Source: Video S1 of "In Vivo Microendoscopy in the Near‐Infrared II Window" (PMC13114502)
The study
The authors build a thin side-viewing endoscope (a GRIN lens with a prism, inside a glass tube) that records near-infrared II fluorescence, and use it in the rectum of living, anaesthetised mice to image blood vessels, lymph nodes and colitis without surgery.

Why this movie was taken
It is part of the basic description of vessel imaging through the rectal wall. The mouse received the organic dye CTTIC intravenously and was filmed while the dye was still circulating, so brightness (shown in blue) reports dye in the vessels. Excitation 915 nm; the printed label gives emission 1100-1400 nm. It is a single-panel, wide-field view without optical sectioning, so vessels at different depths of the intestinal wall appear in the same image. Exposure 100 ms, about 10 frames per second; the printed clock runs from 0.0 to 71.8 s. Scale bar 200 µm. The mouse strain for this movie is not stated.

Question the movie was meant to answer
Which vessels can be seen in the intestinal wall of a living mouse, and how do their appearance and position behave over time?

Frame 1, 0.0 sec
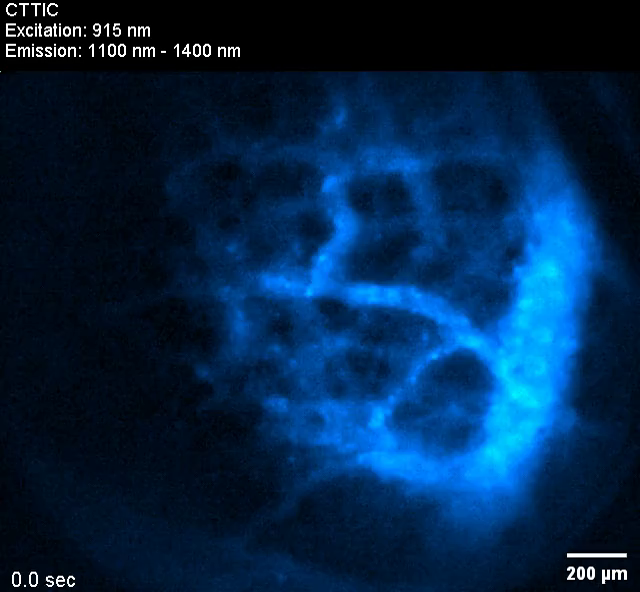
The rectal wall of a living mouse is being perfused with blood carrying CTTIC, so the signal traces the plasma-filled lumens of its vessels. In the mammalian large bowel, arteries enter through the muscle layer and spread into a submucosal plexus. This feeds mucosal capillaries that surround the crypts, and venules return the blood to collecting veins. The vessels serve a wall that also moves, through peristalsis, muscle tone and transmitted breathing, so the recording can test both whether vessels stay filled and whether they hold their position.

At the start the tree is already full of dye, so this is not first arrival. A trunk roughly 200 µm wide is brightest, as expected from its large blood volume. A branch of about 70 µm joins it and meets a second, winding vessel, while a thinner one loops around a poorly labelled patch of tissue. The surrounding mesh has gaps up to about 300 µm, too wide for single crypts, so it is probably mostly submucosal plexus, with unresolved mucosal capillaries adding haze. The trunk's size and blurred edges suggest a collecting vein, perhaps deeper, but one frame shows neither flow direction nor vessel type, and some apparent junctions may be vessels crossing at different depths.

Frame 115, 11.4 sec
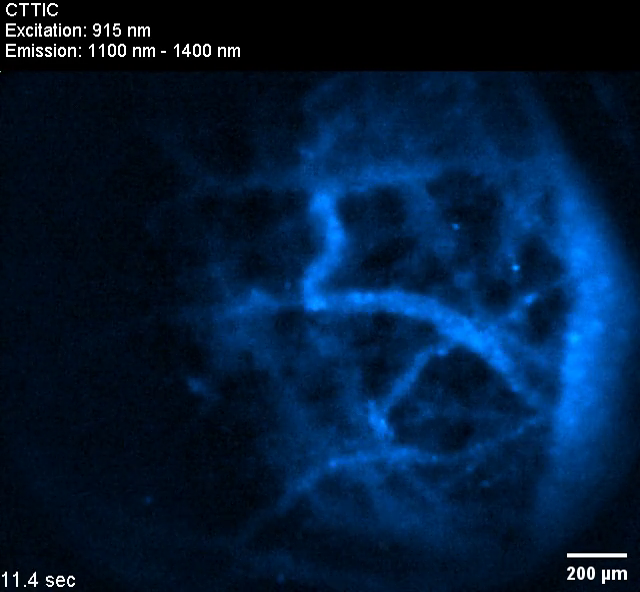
The layers of the rectal wall are sliding over one another while their vessels stay filled with dye. The trunk rocks rather than drifts: it swings out at about 3, 5.7 and 8.4 s, returns each time, and is out again from about 10.5 to 11.4 s, roughly one excursion every 2.7 s. It now lies 150-200 µm further from the winding vessel, which moves more slowly and by less at this point. The trunk therefore probably sits in a deeper or outer layer. Breathing, rhythmic muscle activity or peristalsis could pace it, and the movie does not report which. It is dimmer whenever displaced, more likely because it leaves the best-lit or focal zone than because it loses blood.

The shift corrects the earlier note: the branch's apparent junction with the trunk was largely overlap. The branch continues beyond that point, tapers and approaches a thin vessel that the trunk had covered; whether either drains into the trunk is unresolved.

Brief bright points at changing sites may be dye aggregates or labelled cells carried in blood, but they cannot be tracked.

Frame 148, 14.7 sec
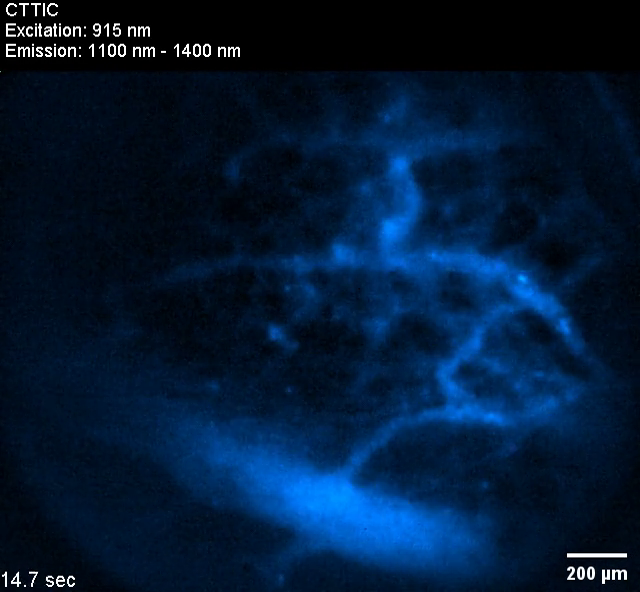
The rectal wall has made a larger, faster excursion, and its vessels stay filled with dye throughout. The trunk first swung back over the branch by 12.6 s and brightened, which supports a lighting or focus effect rather than a change in blood content. After about a second there, the network jumped by roughly 200 µm between 13.5 and 14.1 s, largely keeping its pattern, while the trunk left its former place. A broad, blurred vessel then appeared across the other side of the network. It may be the same trunk displaced or bent, or another deep vessel brought into view; the jump hides which.

Such an abrupt, uneven move fits a muscle contraction or the wall slipping against the rigid probe better than quiet breathing alone, but the cause is not shown. The branch and lower thin vessel still converge without the trunk, suggesting that they share a layer. The thin vessel's new contact with the broad one could again be overlap, since its path earlier extended past that point.

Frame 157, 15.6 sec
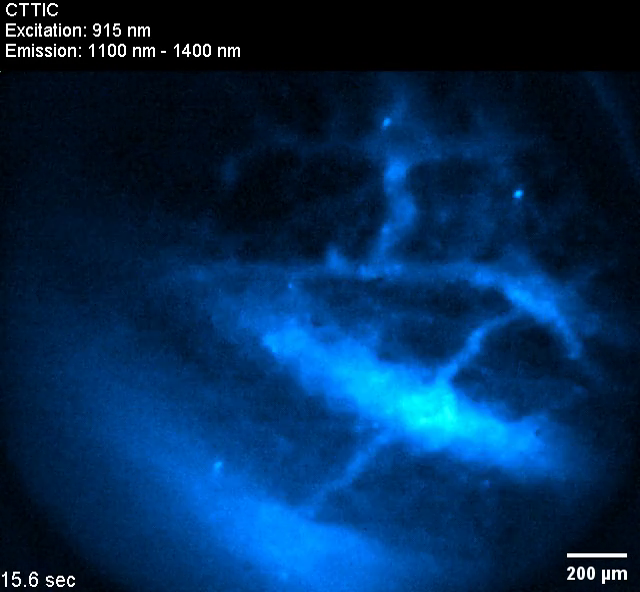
The trunk-like vessel is sliding beneath or over a nearly stationary plexus, so the layers of the rectal wall are shearing again. It sweeps about 400 µm sideways in 0.9 s at a fairly steady pace, while the winding vessel and arch shift by only about 50 µm or less. The thin vessel reappears on the far side of the broad one, showing that their contact at 14.7 s was overlap rather than the thin vessel's end. As it crosses the loop, the broad vessel brightens and its edges sharpen, probably because it enters better illumination or focus.

A second broad, blurred band follows from the opposite side, roughly parallel to the first. At least two large vessels may therefore be coming into view, which leaves the trunk's identity uncertain. Wall contraction or slip could drive this travel.

One bright point beside the winding vessel's far end stays put from 15.0 to 15.6 s, so it is not simply carried off by fast flow; a lodged aggregate or adherent cell is possible.

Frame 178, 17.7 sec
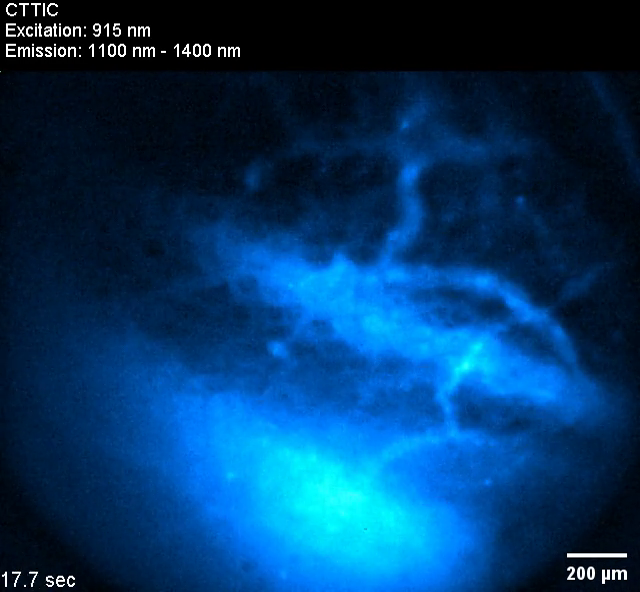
The two large vessels move in step, which suggests that they share a deeper or outer layer sliding past the plexus. They drift away from the arch until 16.5 s, when the second band nearly leaves view, then reverse. By 17.7 s the nearer one has swept about 300 µm back over the arch and the second has come in bright and blurred, while the winding vessel shifts only about 50 µm. The quick reversal makes a single slip against the probe insufficient; breathing, muscle activity or both could drive it.

The sweep uncovers plexus vessels whose lumens stay filled. The thin vessel's hidden stretch is kinked and meets a transverse vessel, probably at a true junction, since they hold together as the large vessel withdraws. It shines brightest where it still crosses that vessel, as expected if signals from stacked lumens add.

Several bright points keep their places relative to the plexus, favouring lodged aggregates or adherent cells over particles in fast flow.

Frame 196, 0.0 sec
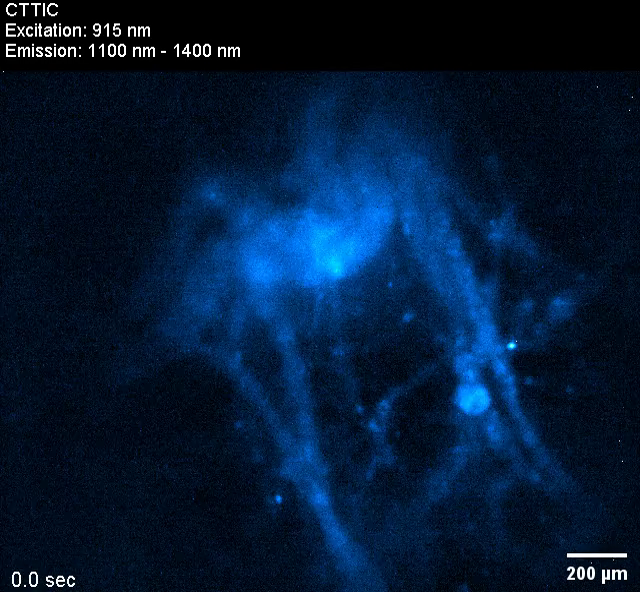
The large vessels of the first site hold over the arch for about a second, then begin to withdraw by 19.2 s. The outer layer therefore pauses before reversing, as contraction, relaxation or breathing could make it do. Between them a bright point recurs at nearly the same place with changing intensity, and a second appears briefly at 18.6 s. This fits a lodged particle moving in and out of focus, or successive particles passing one spot.

The clock then restarts at 0.0 s with a different vascular pattern, so a new recording has begun, probably at another site; the change is not a response of the tissue. Its vessels already carry dye. Two slender vessels converge into a wider one, suggesting a venous confluence or an arterial fork, though overlap is possible. Across a poorly labelled gap, other vessels run nearly parallel beside a rounded body about 110 µm across, which could be a vessel seen end-on, a lymphoid structure or a defocused particle. The weaker signal cannot be read as dye loss.

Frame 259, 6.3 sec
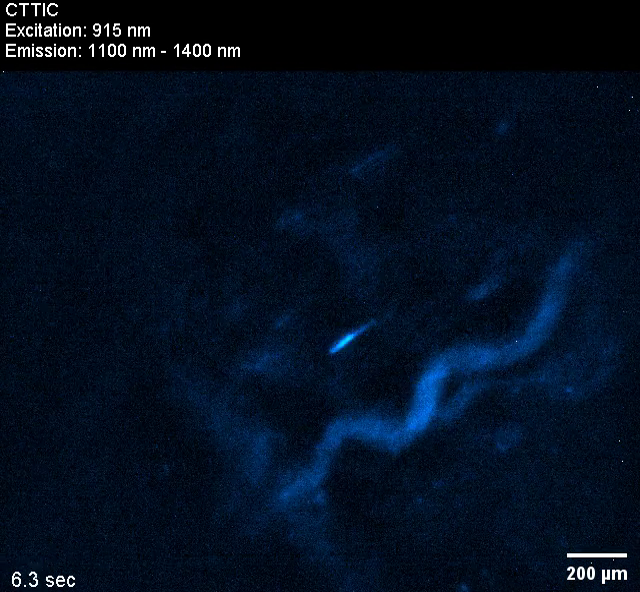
The rectal wall makes two abrupt shifts around a quieter interval, and its vessels stay filled. Between 1.2 and 1.8 s the pattern changes sharply, but probably by displacement: a hazy, bright vessel and the straight vessel leaving it appear to slide together by roughly 300 µm, while a winding vessel of about 70 µm, first glimpsed at the edge, comes to lie across the straight one. The wall then moves less until 5.4 s; the bright crossing could be overlap, a junction or a particle.

By 6.3 s the crossing has moved roughly 300 µm more, in about the same direction, and the brightest point beside it has stretched into a streak. Fainter parallel streaks show that the wall moved during the exposure, at about 1-2 mm/s, so this is not blood flow. The straight vessel, lying across that motion, smears into a faint band rather than emptying. The point is probably lodged or adherent. Two shifts the same way, without a return, suit slip or movement of the probe along the wall at least as well as contraction.

The rounded body vanished by 1.2 s while neighbouring vessels persisted, so a mobile, defocused particle is now likelier than a lymphoid structure.

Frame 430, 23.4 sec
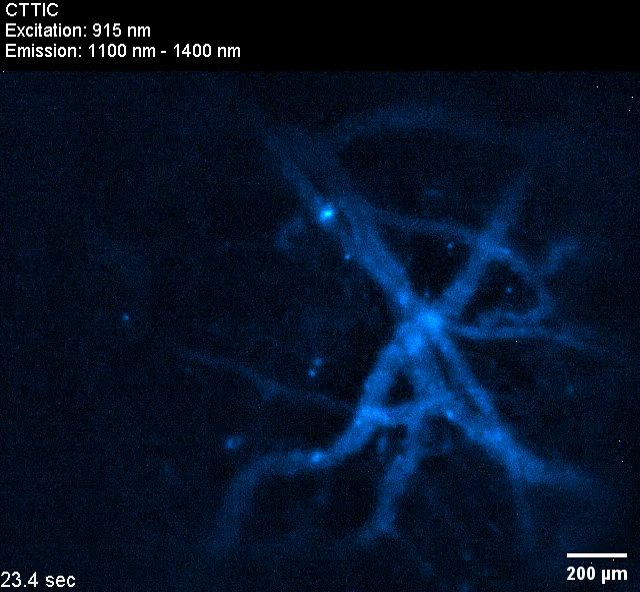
The rectal wall's layers shear slowly here, then the whole view shifts abruptly, with blood still filling the vessels. From 9.0 to 15.0 s the winding vessel barely moves, while a fine forked vessel and several bright points slide together past it, about 300 µm by 12.0 s and 100 µm more by 15.0 s. The fine vessel's contact slides along the winding one, so it is overlap, not a junction. The points' fixed spacing favours lodged aggregates or adherent cells in that layer.

Between 16.8 and 17.7 s a lurch of roughly 600 µm, smeared at 17.1 s, carries the vessels in the same direction as the 6.3 s shift. The winding vessel keeps its bends, so it probably persists as the curved vessel of the new view. The straight vessel that had crossed it leaves, and another straight one enters to complete a star-shaped network. That vessel slides across the steadier curved one, which emerges beyond the hub by 20.4 s, so much of the bright hub is stacked lumens, though true branches may contribute. Slow shear suggests tone or peristalsis; the one-way lurch suits slip or movement of the probe, or a contraction. Neither cause is shown.

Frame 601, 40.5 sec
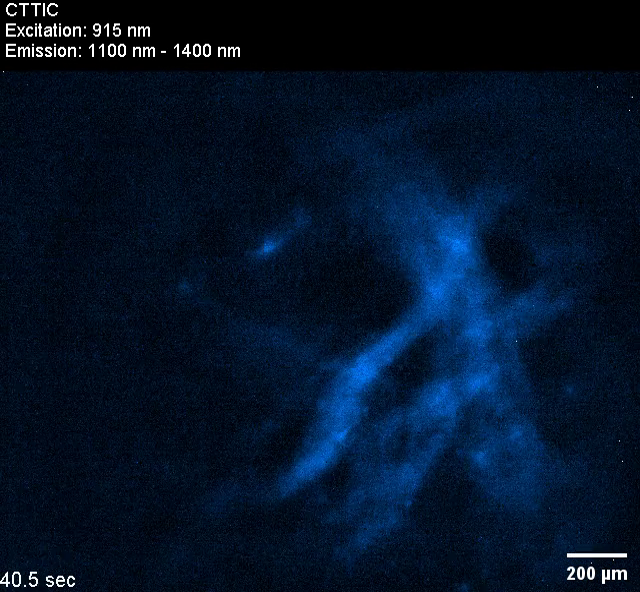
The rectal wall is cycling: one vascular layer slides out and back across another while both stay filled. The straight vessel draws about 150-200 µm away by 26 s, returns by 28.8 s, then withdraws further between 29.7 and 31.8 s. The star comes fully apart, exposing the curved vessel running uninterrupted beneath or above it, then re-forms by about 34 s. This confirms that the bright hub was stacked lumens. The thin side vessel also changes its crossing point and continues past the curved vessel toward a forked vessel, which probably shares its sliding layer.

A bright point near that thin vessel's end travels roughly 700 µm outward and returns, while another, in tissue outside the hub, holds within about 60 µm and keeps its place with the curved vessel. Each appears lodged in its own layer. Outward swings about 5 s apart suit slow muscle activity or changing tone more readily than ordinary breathing, although neither was recorded.

At 40.5 s even the steadier layer lurches: its point streaks about 200 µm, near 2 mm/s, so the vessels' widening is motion smear, not dilation or dye leakage.

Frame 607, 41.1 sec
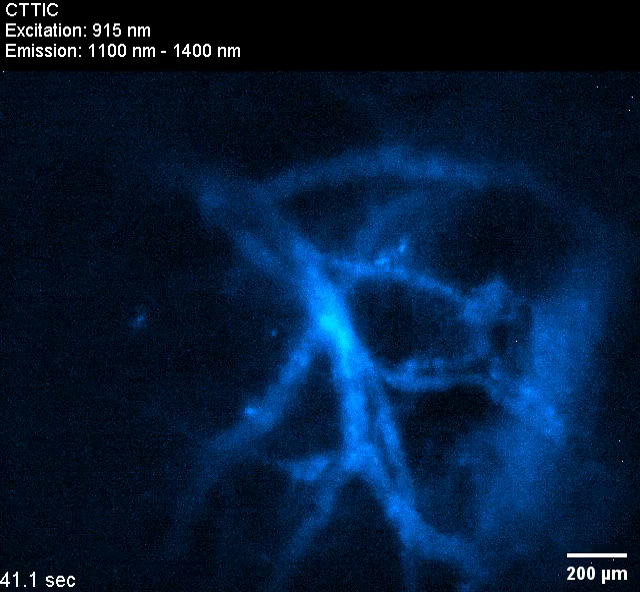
The rectal wall's layers are now travelling mostly together and slowing down, unlike the earlier sliding of one across another. The brightest point moves about 500 µm in 0.6 s, near 0.8 mm/s. Over the last 0.3 s the hub, lower fork and side loop each shift roughly 200 µm in nearly the same direction. Such bulk movement suits contraction or relaxation, or slip against the probe; the frames cannot separate them.

As the smear clears, slender filled vessels with dark gaps return, which supports motion over dilation or leakage as the cause of the widening. The central band resolves into at least two near-parallel vessels that converge below the hub; they could be a paired arteriole and venule, or lumens at different depths. The hub's brightening probably reflects better light or focus on stacked lumens.

A broad, blurred signal enters beside the loop, possibly a large deep vessel or unresolved capillaries. The brightest point dims as it nears the edge of view, where light or focus probably falls off.

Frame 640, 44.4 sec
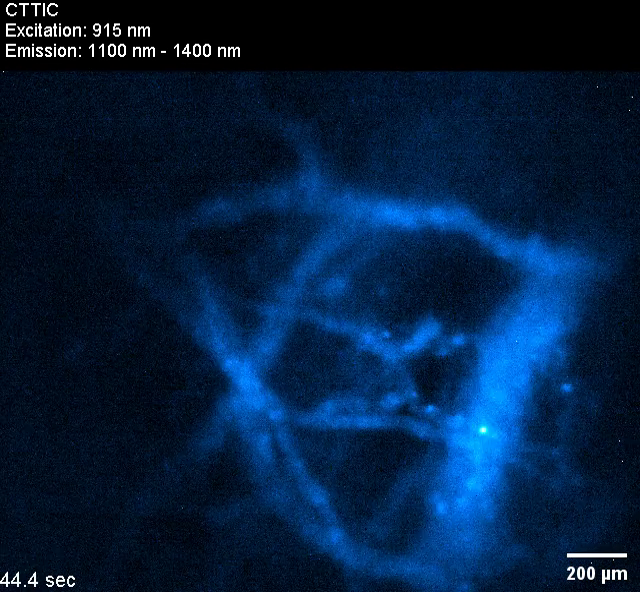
The view now crosses the rectal wall in steps: the vessels stay almost still until 42.3 s, shift about 125 µm within 0.3 s, hold to within about 10 µm until 44.1 s, then shift a similar distance by 44.4 s. The hub, arch and fine loop keep nearly the same arrangement, so they travel as a unit, and both steps continue the direction of the preceding lurch without any return. One-way steps separated by stillness suit stick-and-slip against the probe, or movement of the probe, better than breathing or a contraction that relaxes; the movie does not report the cause.

The broad signal resolves into a band about 200 µm wide with definable edges, making a large vessel likelier than unresolved capillaries. The arch meets its upper end and another vessel approaches its lower end, as tributaries of a collecting vein might, but overlap remains possible. It brightens as the hub dims, favouring altered light or focus over more circulating dye.

A straight vessel from the arch now reads clearly through the hub toward the lower fork, again suggesting stacked lumens. The fine loop stays closed as it moves, so some of its junctions are probably real. The bright points over the broad vessel cannot be matched securely, so they do not reveal flow.

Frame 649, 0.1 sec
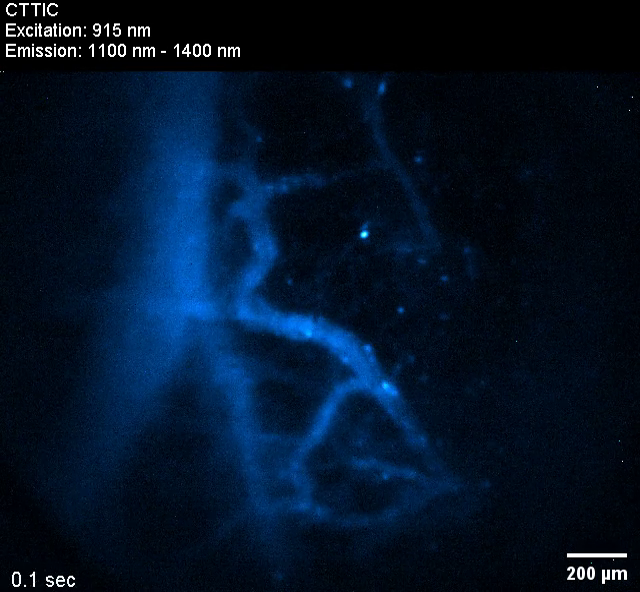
In the second site's last moments the rectal wall carries its large vessel, arch and hub roughly 80-150 µm the same way, mostly by 44.7 s, then nearly stops. The arch stays attached to the large vessel's upper end throughout, favouring a true tributary or branch. The lower thin vessel instead emerges beyond the large one by 45.0 s, so that earlier candidate tributary probably just crosses it. The brightest point is gone within 0.3 s, so it was carried off or left focus.

The clock then restarts, marking a third recording rather than a tissue response. A blurred vessel about 200 µm wide forks or receives two limbs, suiting a deeper collecting vein, though direction is unknown. A sharper, winding vessel of about 80 µm overlies or joins it, with faint signal continuing beyond their bright contact, so overlap is possible. Its side branch appears to close a loop, as submucosal plexus anastomoses do. Isolated points in dark tissue may mark particles in unresolved capillaries.

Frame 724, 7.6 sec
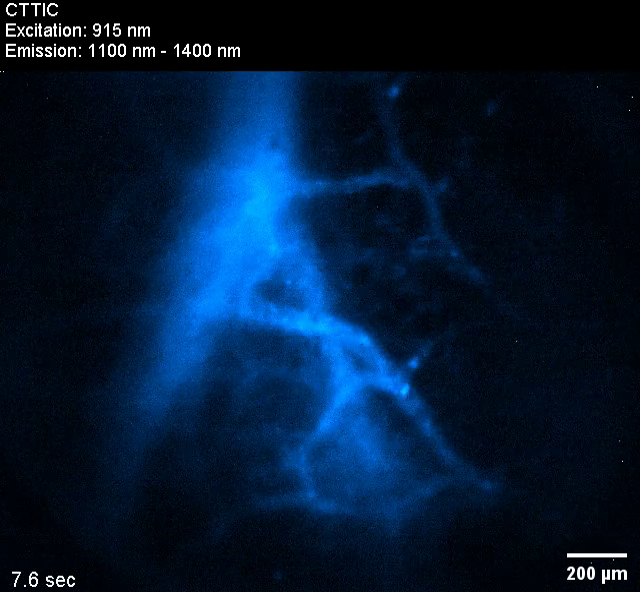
The third site's outer layer rocks gently until 6.4 s, then slides far past the plexus by 7.6 s, with both layers still filled. Early on, the blurred part of the deep vessel swings at least 100 µm toward and away from the winding vessel, brightening at about 1.9 and 4.6 s. The larger move then carries its trunk about 300 µm sideways, over the winding vessel's upper stretch, while its fork also retreats along its own length; the fork shifts roughly 350 µm in all and the winding vessel only about 80 µm. The limbs shift by unequal amounts, as one oblique fork sliding lengthwise would, so a true fork remains likely. The winding vessel's contact, first near the crotch, now lies along one limb beyond the fork, so the earlier bright contact was mainly overlap. Brightening where the layers stack fits added signal or better focus, not dye arrival. Contraction, or a strong breath on top of the rocking, could drive this.

The transverse vessel keeps its meeting point with the slender vessel, so that junction is probably real.

During the gentler phase, two isolated points hold position but vary in brightness, suggesting lodged particles or adherent cells. Points along the transverse vessel differ from moment to moment and are largely gone by 6.4 s, so some may be carried by blood, though direction cannot be followed.

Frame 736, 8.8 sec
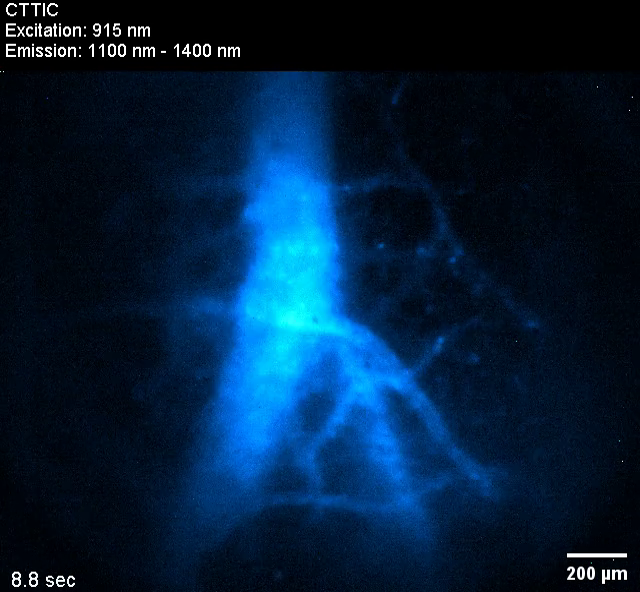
The outer layer holds its displaced position, then slides quickly to a new one, with both sets of vessels still filled. Until 8.5 s the deep vessel's fork stays roughly in place. Within the next 0.3 s its broad limb sweeps about 300 µm toward the winding vessel (roughly 1 mm/s) and the crotch again meets that vessel, which shifts less than 50 µm. Only the lengthwise retreat has been undone: the trunk does not go back to its starting place but lies some 350 µm to the side of it, across what had been open plexus. The shear is therefore partly reversed and partly a lasting shift. A brief contraction relaxing, a deep breath, or resettling of the wall against the probe could produce this.

The narrower limb hardly moves as the broad one sweeps, so the fork changes its appearance and this step cannot confirm that both limbs are one vessel. The winding and transverse vessels now have faint continuations beyond the large vessel, suggesting that both cross it rather than drain into it. The brightening again fits stacked lumens and better light or focus, not more dye.

Along the winding vessel's side branch, an outer point persists while the inner bright points vanish by 8.8 s, so some particles may be lodged and others carried away or out of focus.

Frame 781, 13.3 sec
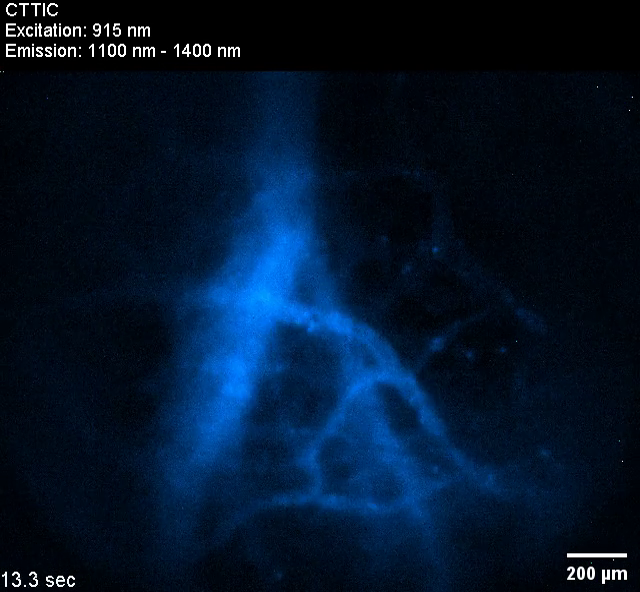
The outer layer is swinging past the plexus again, and blood keeps both filled. The deep vessel's crotch pulls slightly clear of the winding vessel by 10.0-11.2 s, falls back over it by 11.8 s, then withdraws 200-300 µm by 13.0 s and has begun to turn by 13.3 s, while the winding vessel shifts only some 50 µm. Repeated excursions of unequal size make an isolated contraction less likely. Irregular muscle activity or variable breathing remains possible.

Both limbs now show separately, and the winding vessel crosses them with a faint continuation beyond, again favouring crossing over drainage. Its side branch keeps its attachment as one limb slides behind it, so that junction is probably real.

The trunk and the slender network dim sharply twice, at 9.1 and 13.3 s. The first dimming recovers within 0.3 s, comes with little displacement, and leaves the lower limb almost as bright. Loss this brief and this local suits one end of the view leaving good light, focus or contact with the probe, rather than dye clearance or emptying.

One point beside the slender network flickers in place, probably lodged. Others flash once within the winding vessel or its branch, perhaps carried by blood.

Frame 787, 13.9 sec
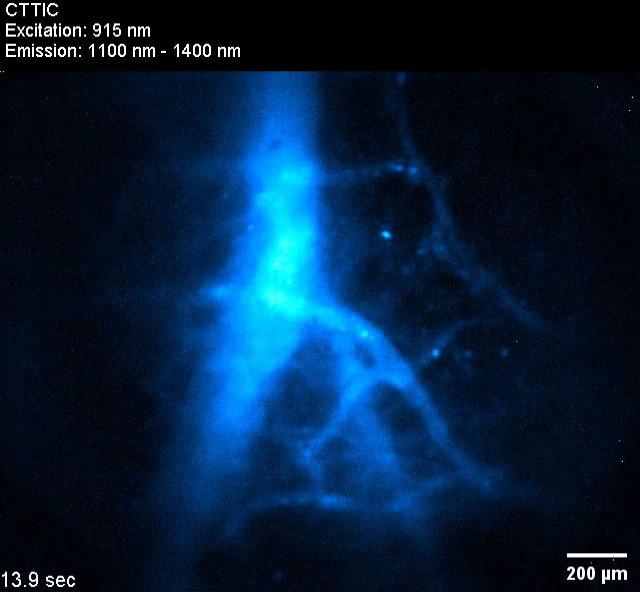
The outer layer returns quickly past the plexus again, with both sets of vessels still filled. The deep vessel's broad limb moves about 70 µm sideways, mostly by 13.6 s, and its crotch settles back over the winding vessel, which shifts less than 50 µm. The stroke is smaller than that of 8.5-8.8 s and follows another return at 11.2-11.8 s, so quick returns are recurring every few seconds rather than marking a single contraction. Rhythmic muscle activity or slow, deep breaths could produce them.

The deep vessel and the slender network brighten together, the trunk more than twofold within 0.3 s, too fast and too widespread for new dye. This supports reading the dimming at 13.3 s as lost light or focus. The winding and transverse vessels again show faint continuations beyond the large vessel, favouring crossing.

In the dark tissue, a faint point turns bright almost in place, and points in and near the side branch keep their positions; these are probably lodged particles or adherent cells. Points along the transverse and winding vessels come and go, so some may be carried by blood.

